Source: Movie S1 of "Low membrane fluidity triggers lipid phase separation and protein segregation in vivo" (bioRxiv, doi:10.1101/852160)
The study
The authors change the fatty acid composition, and so the fluidity, of the membranes of living bacteria (Bacillus subtilis and Escherichia coli), and test what this does to the cells and their membranes.

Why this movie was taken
It follows the membranes of living B. subtilis over time with and without a supplied fatty acid precursor. The strain (HS527, Δbkd Δdes, called "Δbkd") cannot make its own precursors for branched chain fatty acids, which normally help keep the membrane fluid, and lacks the lipid desaturase. Cells were grown with the precursor isobutyric acid (IB), washed precursor-free and placed on slides with IB-supplemented medium (top row, "IB") or precursor-free medium (bottom row, "PF"). Left: phase contrast. Right: fluorescence of FM 5-95, a hydrophobic dye that shows the plasma membrane, in greyscale. One frame every 5 min, printed clock 5 to 250 min. Scale bar 3 µm.

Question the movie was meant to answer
How do cell growth and the pattern of membrane staining compare over time between cells with and without the precursor?

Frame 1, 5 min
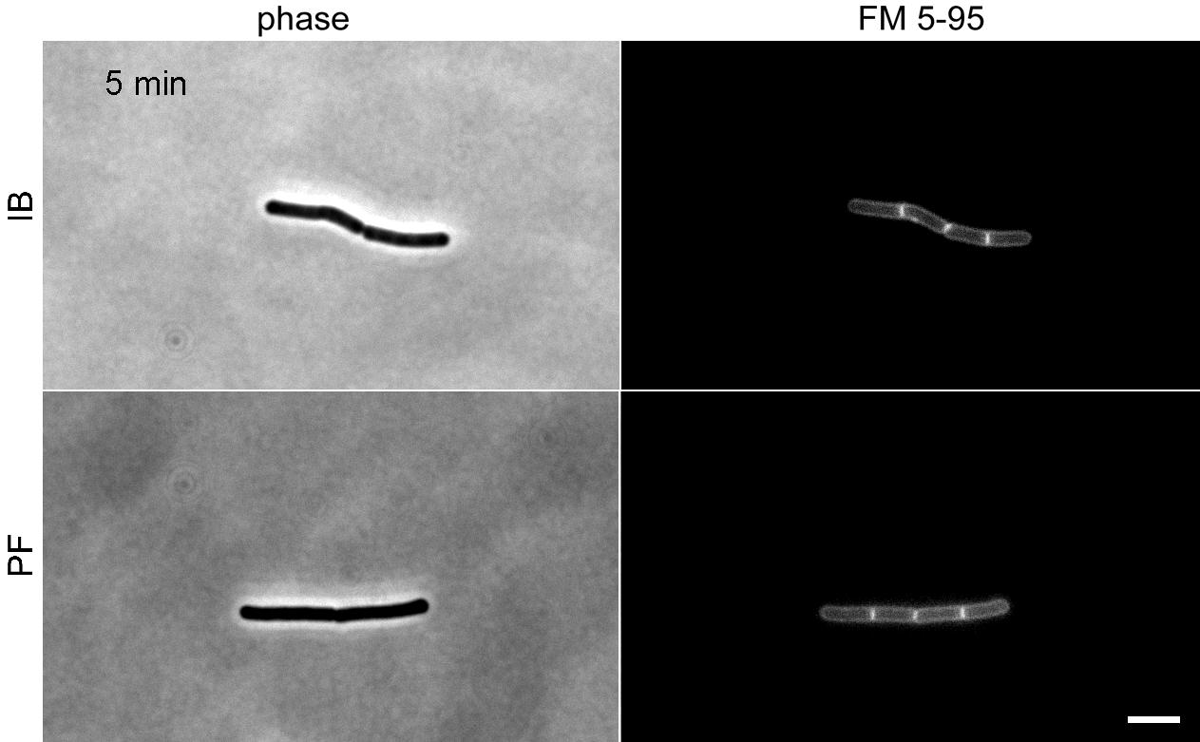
Each row follows one short *B. subtilis* chain whose plasma membrane must stay fluid enough for its proteins to diffuse, transport and build wall as the rods elongate. In this species, Bkd normally makes branched acyl-CoA primers from amino acid-derived keto acids. The resulting iso and anteiso chains pack loosely, and the Des desaturase can add kinked chains. This strain lacks both routes, so it depends on isobutyric acid, which is converted to a primer for iso fatty acids. Without it, growth should dilute the existing branched lipids with more tightly packing straight saturated ones, so any effect should build up gradually. The experiment tests whether growth and membrane organisation survive that shift.

At 5 min both chains look healthy and alike, probably because both still carry the lipids made before the wash. Each is about 10–11 µm long and phase-dark, as expected of intact cells with dense cytoplasm. FM 5-95 outlines the cells fairly evenly, with no large patches or gaps, so the dye reports no gross lateral segregation. Three septa divide each chain into four cells; they stain more strongly because two membranes lie back to back there. Only the middle junction is notched in phase contrast, so the outer septa have closed, or nearly so, before the daughter cells separate.

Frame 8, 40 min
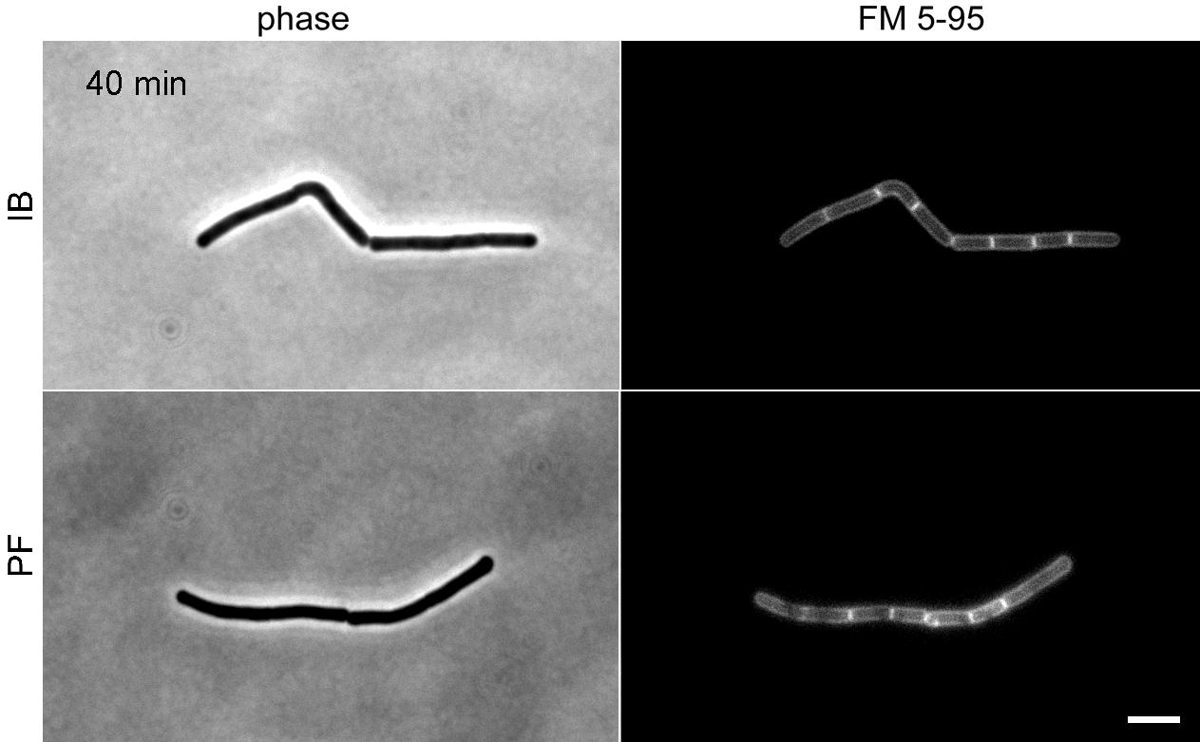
Both chains keep growing and dividing on their inherited membranes, but the precursor-free chain now shows slightly slower growth and the first uneven dye staining. By 40 min the IB chain has gone from about 11 to 22 µm and placed new septa in all four original cells, making eight compartments. The PF chain has reached about 19 µm with roughly seven compartments: one end cell lacks a clear new septum, and the septum near the other end is faint. With one chain per condition, this small lag could be ordinary variation.

IB membranes stay evenly stained. In the PF chain, FM 5-95 brightens into spots from 35 min at the central junction and along the neighbouring cell's side wall, and the spots remain at 40 min. This may be early lipid packing heterogeneity as branched lipids are diluted by growth, though membrane infolding or new septal membrane could also concentrate dye. Every PF cell remains phase-dark, so there is no sign of lysis.

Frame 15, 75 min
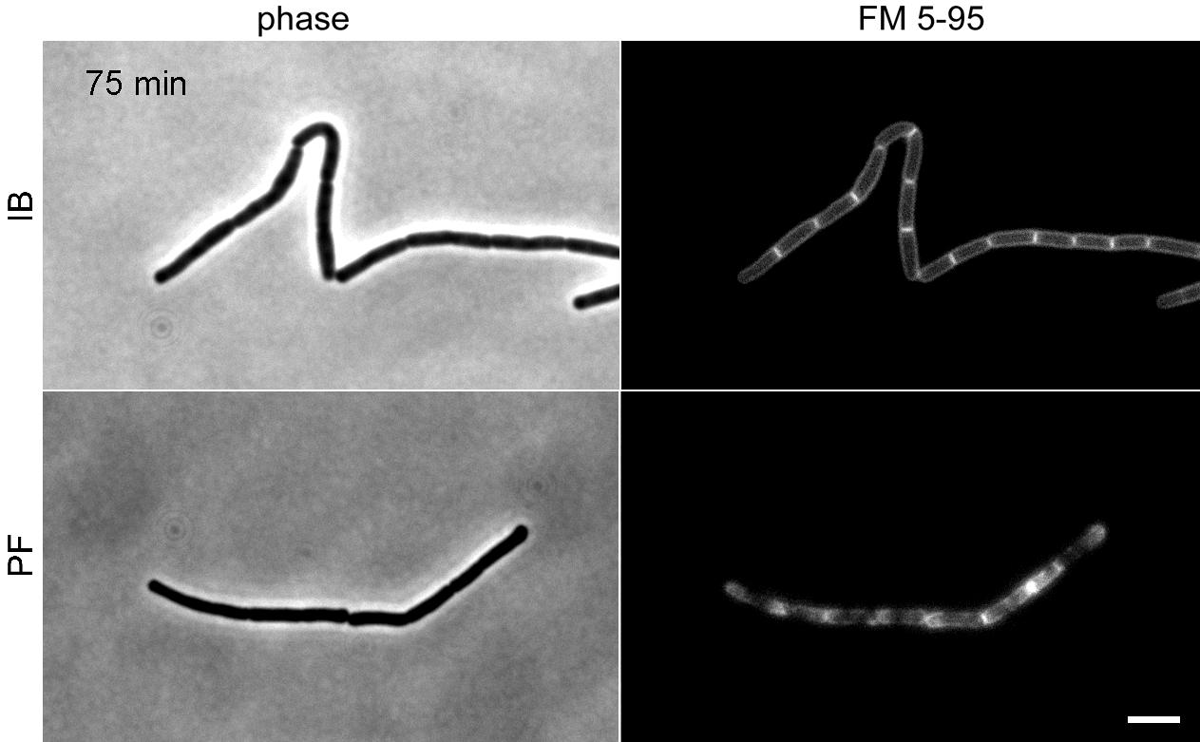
The precursor-free chain loses membrane uniformity first and then growth, while its cells remain phase-dark. Its length still doubled about every 40 min when the first dye spots appeared, but growth slows after 40 min and nearly stalls between 50 and 60 min. Over the whole interval it lengthens only from about 19 to 24 µm. It still completes one septum, in the end cell beyond the bend by 50 min, where dye brightness steps sharply between the two daughters. The IB chain, doubling about every 35 min up to 60 min, goes from about 22 µm to at least 37 µm, growing out of the field and adding septa, with notches now marking separating daughters. Such a divergence is hard to dismiss as ordinary variation, although it is still one chain each.

FM 5-95 in the PF cells has broken into bright patches beside dim wall stretches, and several septa have blurred. Phase-dark cells must still have membrane in those dim stretches, so infolding alone explains the pattern poorly. Probably straight-chain lipids are packing into gel-like areas that exclude the dye; in other *B. subtilis* work, Nile red gathers in fluid domains when the membrane phase-separates (PMC11237406). Stiffening could slow transport and wall synthesis, but the dye alone cannot prove a phase change. IB membranes stay even.

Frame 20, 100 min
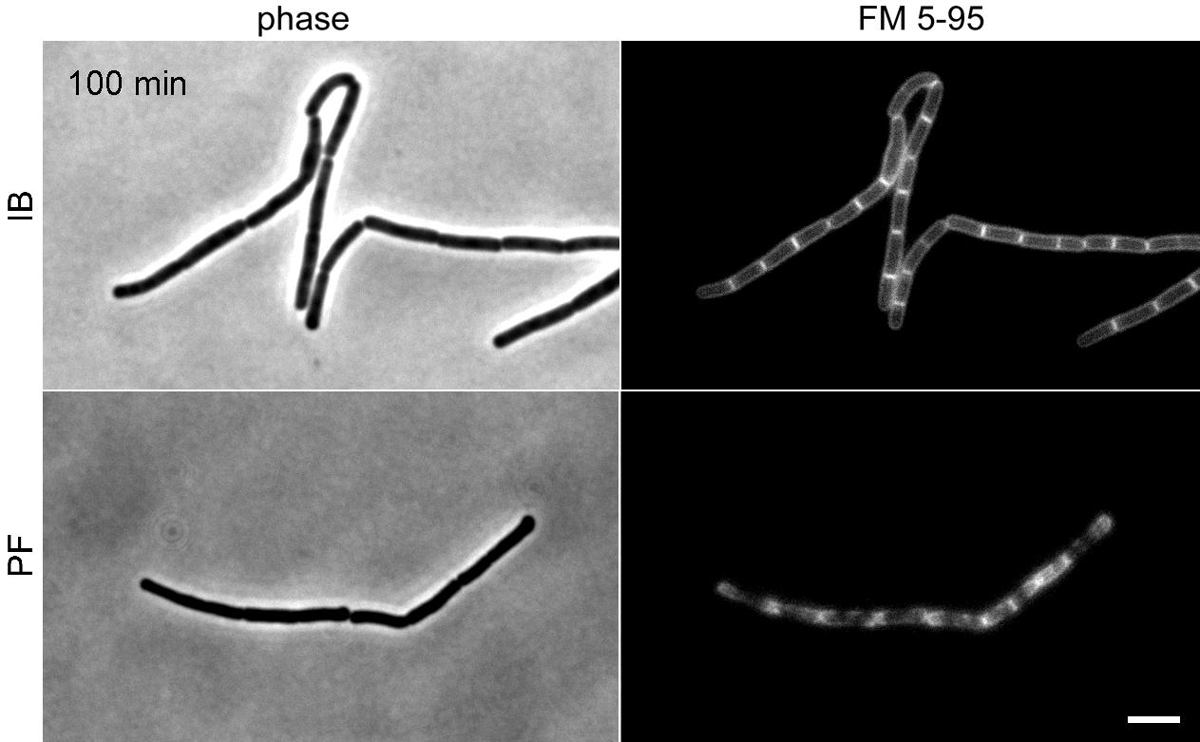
The precursor-free chain has almost stopped growing, yet it still lays down one more cross-band. It lengthens only from about 24 to just under 26 µm. In the compartment just beyond the bend, where no septum lay at 60 min, a bright band appears by 85–90 min and persists, so a late division seems to be finishing on a patchy membrane. The cells remain phase-dark, so growth is failing without visible bursting. The main FM 5-95 patches keep nearly the same places relative to one another. Along the straight side they lie about 3 µm apart and can be followed back to septa seen by 40 min, so the spacing largely reflects division sites, where poles and septal membrane hold dye. Lipids in a fluid bilayer mix across a cell within seconds, so bright and dim stretches that persist between these sites suggest stable domains or anchored membrane.

The IB chain keeps making membrane and wall: traceable stretches lengthen about 1.5-fold, and new septa form. Separated daughters slide past each other as the elongating chain folds, and another junction bends sharply. One cell near a bend bulges, yet its membrane stays evenly stained, unlike the PF pattern.

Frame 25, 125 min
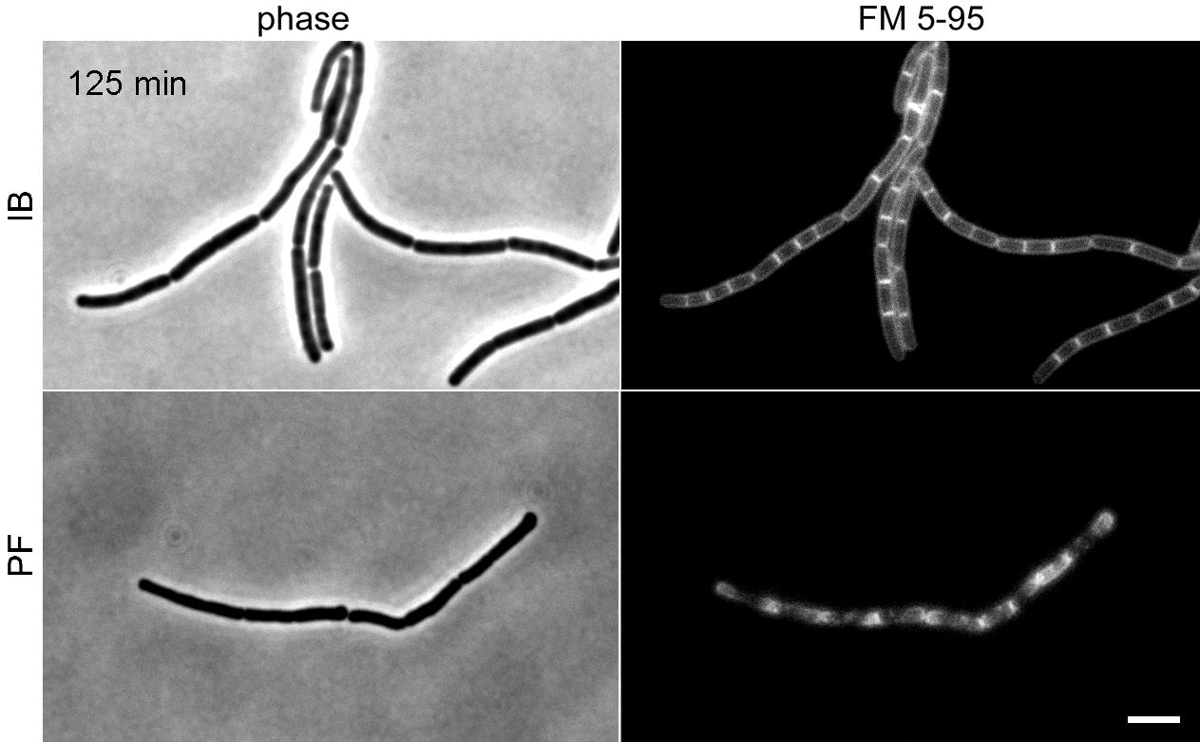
The precursor-free chain is essentially arrested at about 26 µm, and one of its compartments now shrinks abruptly. Between 100 and 105 min the second compartment from the central junction, on the side away from the bend, narrows by about 8% in phase. Its dye outline tightens, the patch at its inner septum brightens and shifts, and the gap at the central junction shows more clearly. Its neighbours do not narrow, so the change stops at septa and is not a focus shift. Probably that compartment lost turgor or leaked some contents while its septa kept it sealed from the rest. The cells stay phase-dark, so this is not full lysis, but viability is doubtful. Elsewhere the patches keep their positions, and the late cross-band beyond the bend sharpens. In other work, a peptide that rigidifies the *B. subtilis* membrane and splits it into domains also blocks wall synthesis and triggers autolysis (PMC5343580).

The IB chain still grows: one free arm lengthens about 1.4-fold in 25 min, a doubling time near 50 min, slower than the 35 min of its first hour. If both rows had the same dye and illumination, phototoxicity alone is unlikely to explain the PF arrest. At the sharply bent IB junction, the two poles have come apart and neighbouring segments lie side by side. Autolysins probably weakened the shared septal wall, while elongation supplied the bending force.

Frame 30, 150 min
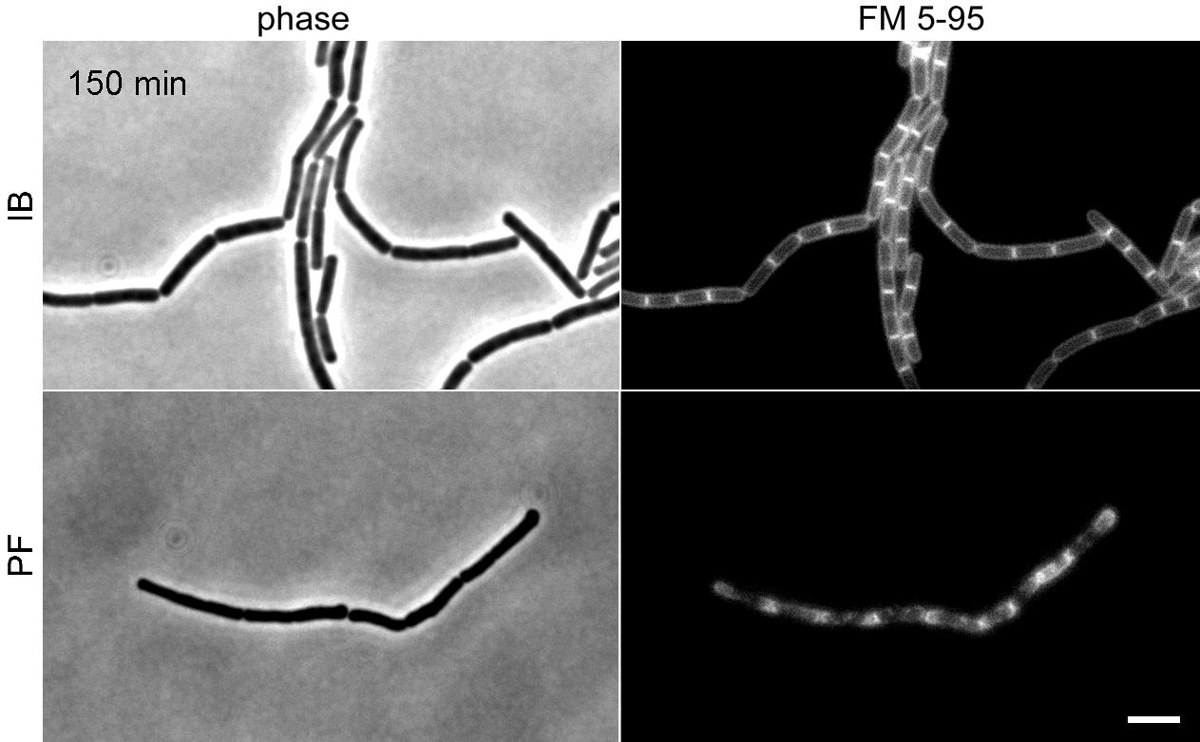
The IB chain keeps growing while older junctions give way, so its cells are still coordinating elongation, septation and wall separation. One traceable stretch of the free arm lengthens about 1.4-fold again, and its older middle septum becomes a notched, bent junction. In the opposite arm, a junction kinks progressively until, by 145 min, one pole has slipped past its neighbour. In the central bundle, a segment hinges away from the cells beside it at 150 min. This supports the earlier idea that autolysins weaken septal walls and growth forces snap them. FM 5-95 still stains the membranes evenly, including those of some bundled cells that look paler in phase, probably from neighbouring halos.

The PF chain shows almost no growth and no new division, and its dye patches hold their places while dimming slightly. The compartment that narrowed at 105 min stays slim, so it has not regained its volume, but no other compartment drops in this interval. The chain remains phase-dark. Having lasted this long, the pattern looks like a stable membrane state, though anchoring could also hold it.

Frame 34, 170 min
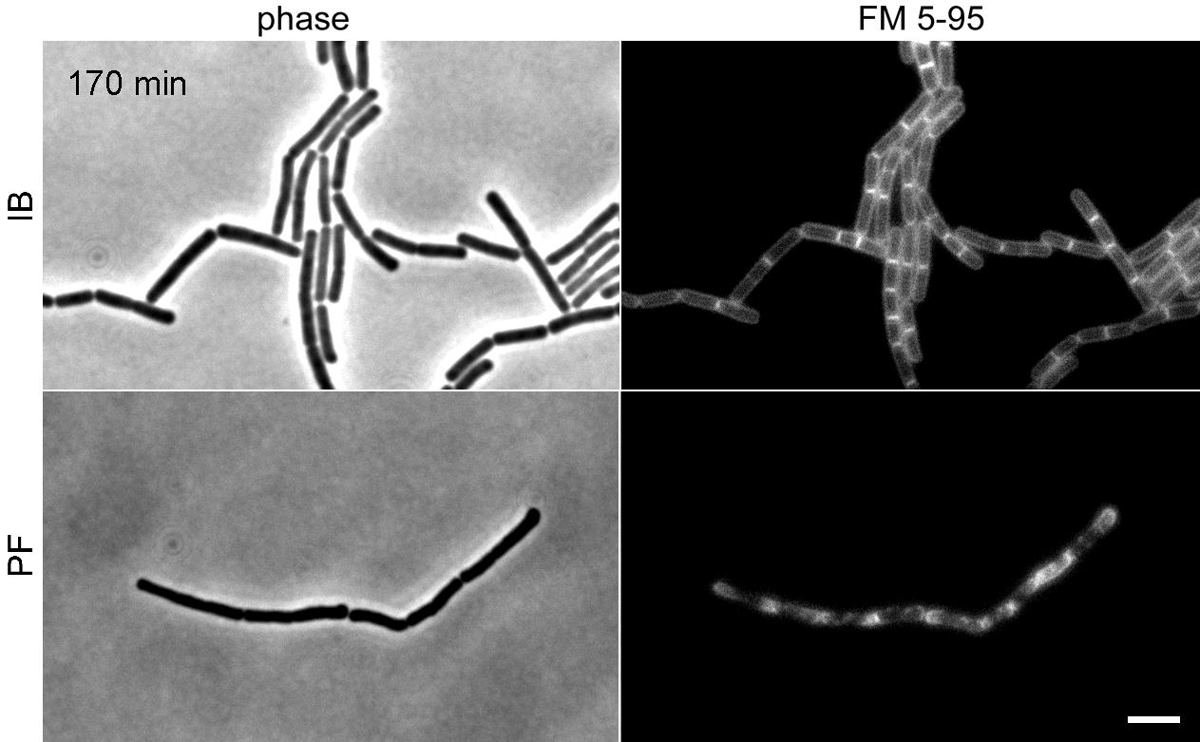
The IB chain is breaking up into shorter groups because its cells keep elongating while their older septal walls give way. By 160 min, junctions at three bends have failed, in the two arms leaving the bundle and in the chain below. Another fails by 165 min farther along the arm leading to the neighbouring cluster. At each break the new poles slide past each other. Arms held at both ends probably come under compression as they lengthen, so they buckle and snap at septa already weakened by autolysins. In the bundle, the hinged segment comes off its partner and lies parallel to its neighbours. The tilted segment beside the cluster lengthens about 1.3-fold in 20 min, so doubling still takes about an hour. New septa form, and the freed poles stain evenly and stay phase-dark, so separation leaves the membrane intact.

The PF chain shows no growth or division, but two more compartments shrink. The one just beyond the bend narrows by about 7% at 155 min, and the daughter on the far side of the late cross-band narrows by about 4% around 165 min. Because the two change separately, that cross-band is probably a closed septum. Each compartment seems to fail on its own schedule, probably by losing turgor or leaking, although all remain phase-dark and the dye patches stay in place.

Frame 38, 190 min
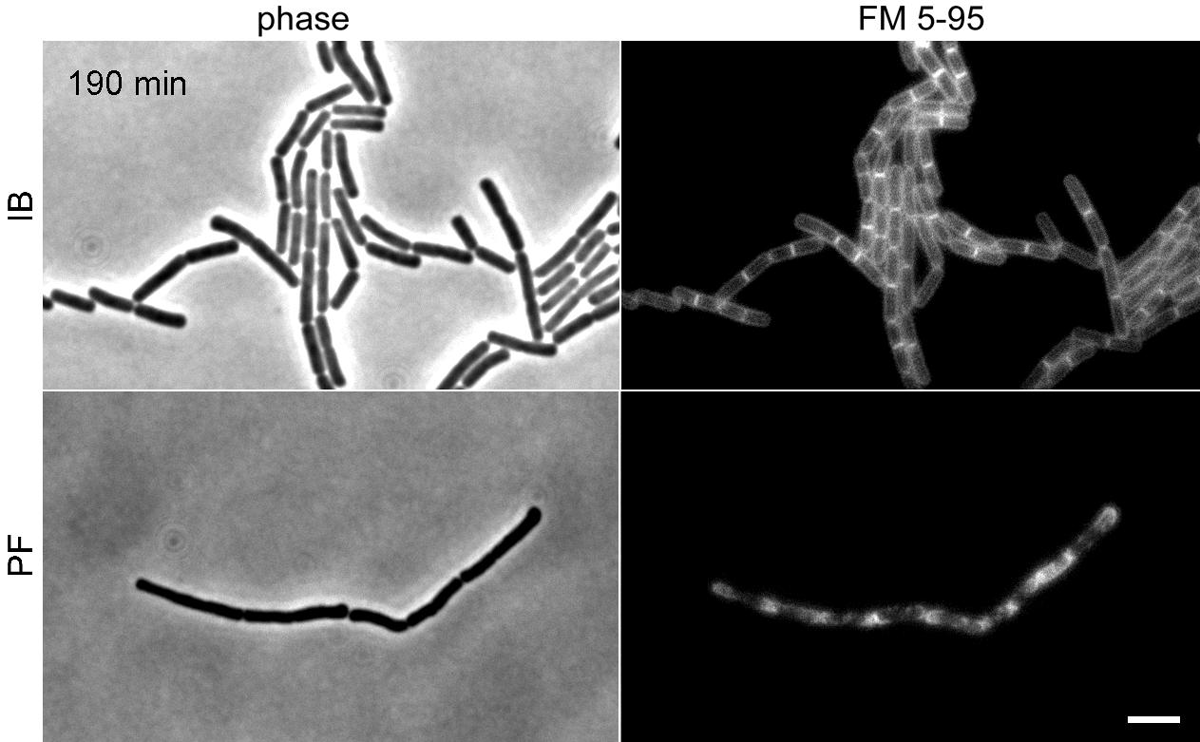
The IB cells are now turning septa into hinges soon after making them, so growth and wall separation stay in step. In the arm leading to the cluster, a two-cell segment that was straight with a bright septum at 170 min folds at that septum, and by 190 min one daughter juts outward. Its neighbour chain probably pushes on the free pole as it lengthens, while autolysins loosen the shared wall. Growth elsewhere in the colony probably drives similar buckling: in the upper bundle, two segments swing from oblique to nearly crosswise between 175 and 190 min, and junctions slip in the far arm by 185 min and at the base of the cluster by 190 min. The tilted segment lengthens only about 1.2-fold in 20 min, a doubling time somewhat over an hour, so this segment at least grows more slowly than cells did early on. FM 5-95 still shows no patches like those in PF cells.

The PF chain shows no further abrupt shrinkage. Its length and dye pattern hold and its cells stay phase-dark, while the junction farther out on the arm beyond the bend opens slightly. The arrest shows no sign of reversing.

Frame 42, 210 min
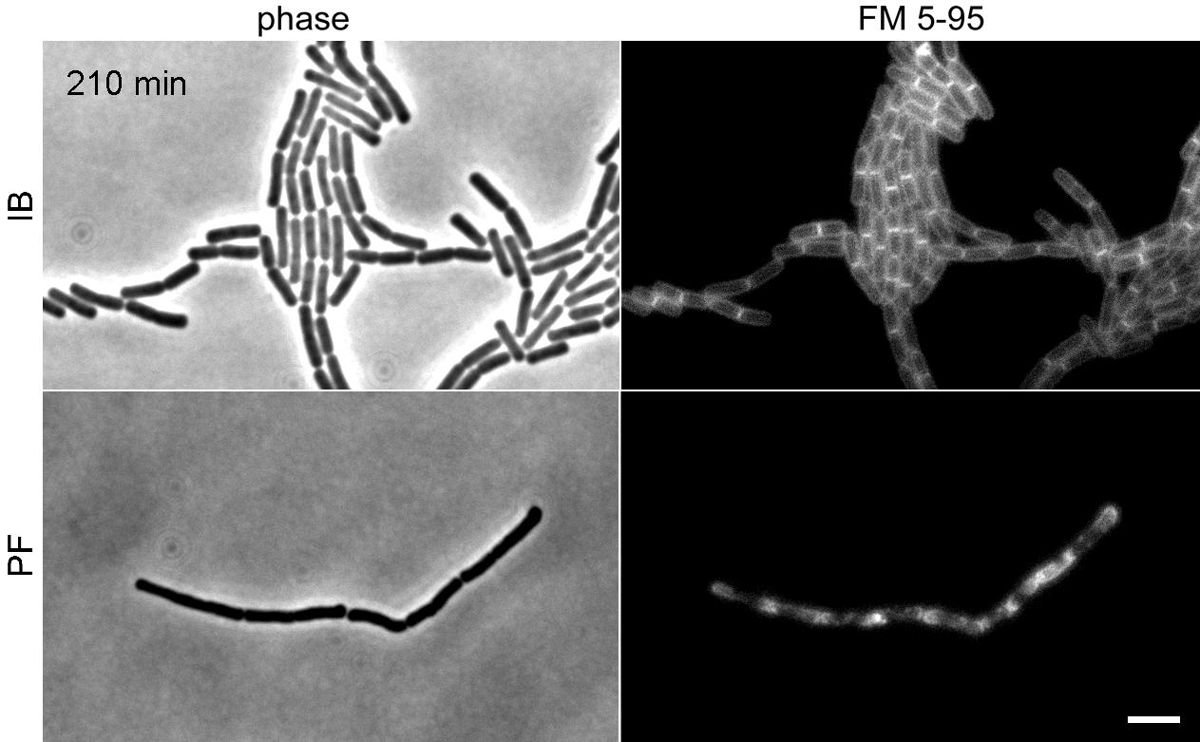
The IB colony is changing from chains into a packed raft, as growth pressure breaks files of cells and slides the pieces side by side. In the left arm, the two-part segment leaning on the bundle bends by 195 min. It folds at its junction by 200 min, leaving its outer part parallel to the arm while the inner part stays against the bundle. The long file bordering the right cluster kinks at 200 min and breaks by 205 min, with short cells now stacked at the gap, probably forced in by the lengthening arm and expanding cluster. In the bundle, cells fill the lower gap and many new septa appear, several abreast in adjacent files, so neighbouring cells are probably close in cell-cycle stage. The bundle stains brighter where membranes abut or overlap, but individual cells show no PF-like patches.

The PF chain does not grow or divide, but another compartment shrinks at 195 min. The cell beside the central junction, on the side away from the bend, narrows by about 6–7%; its pole draws back so the central gap widens, and the dye patch at its far septum flares and stays brighter. The compartment shortens as well as narrows, as a wall would if the turgor stretching it fell. All cells remain phase-dark and other patches hold their places.

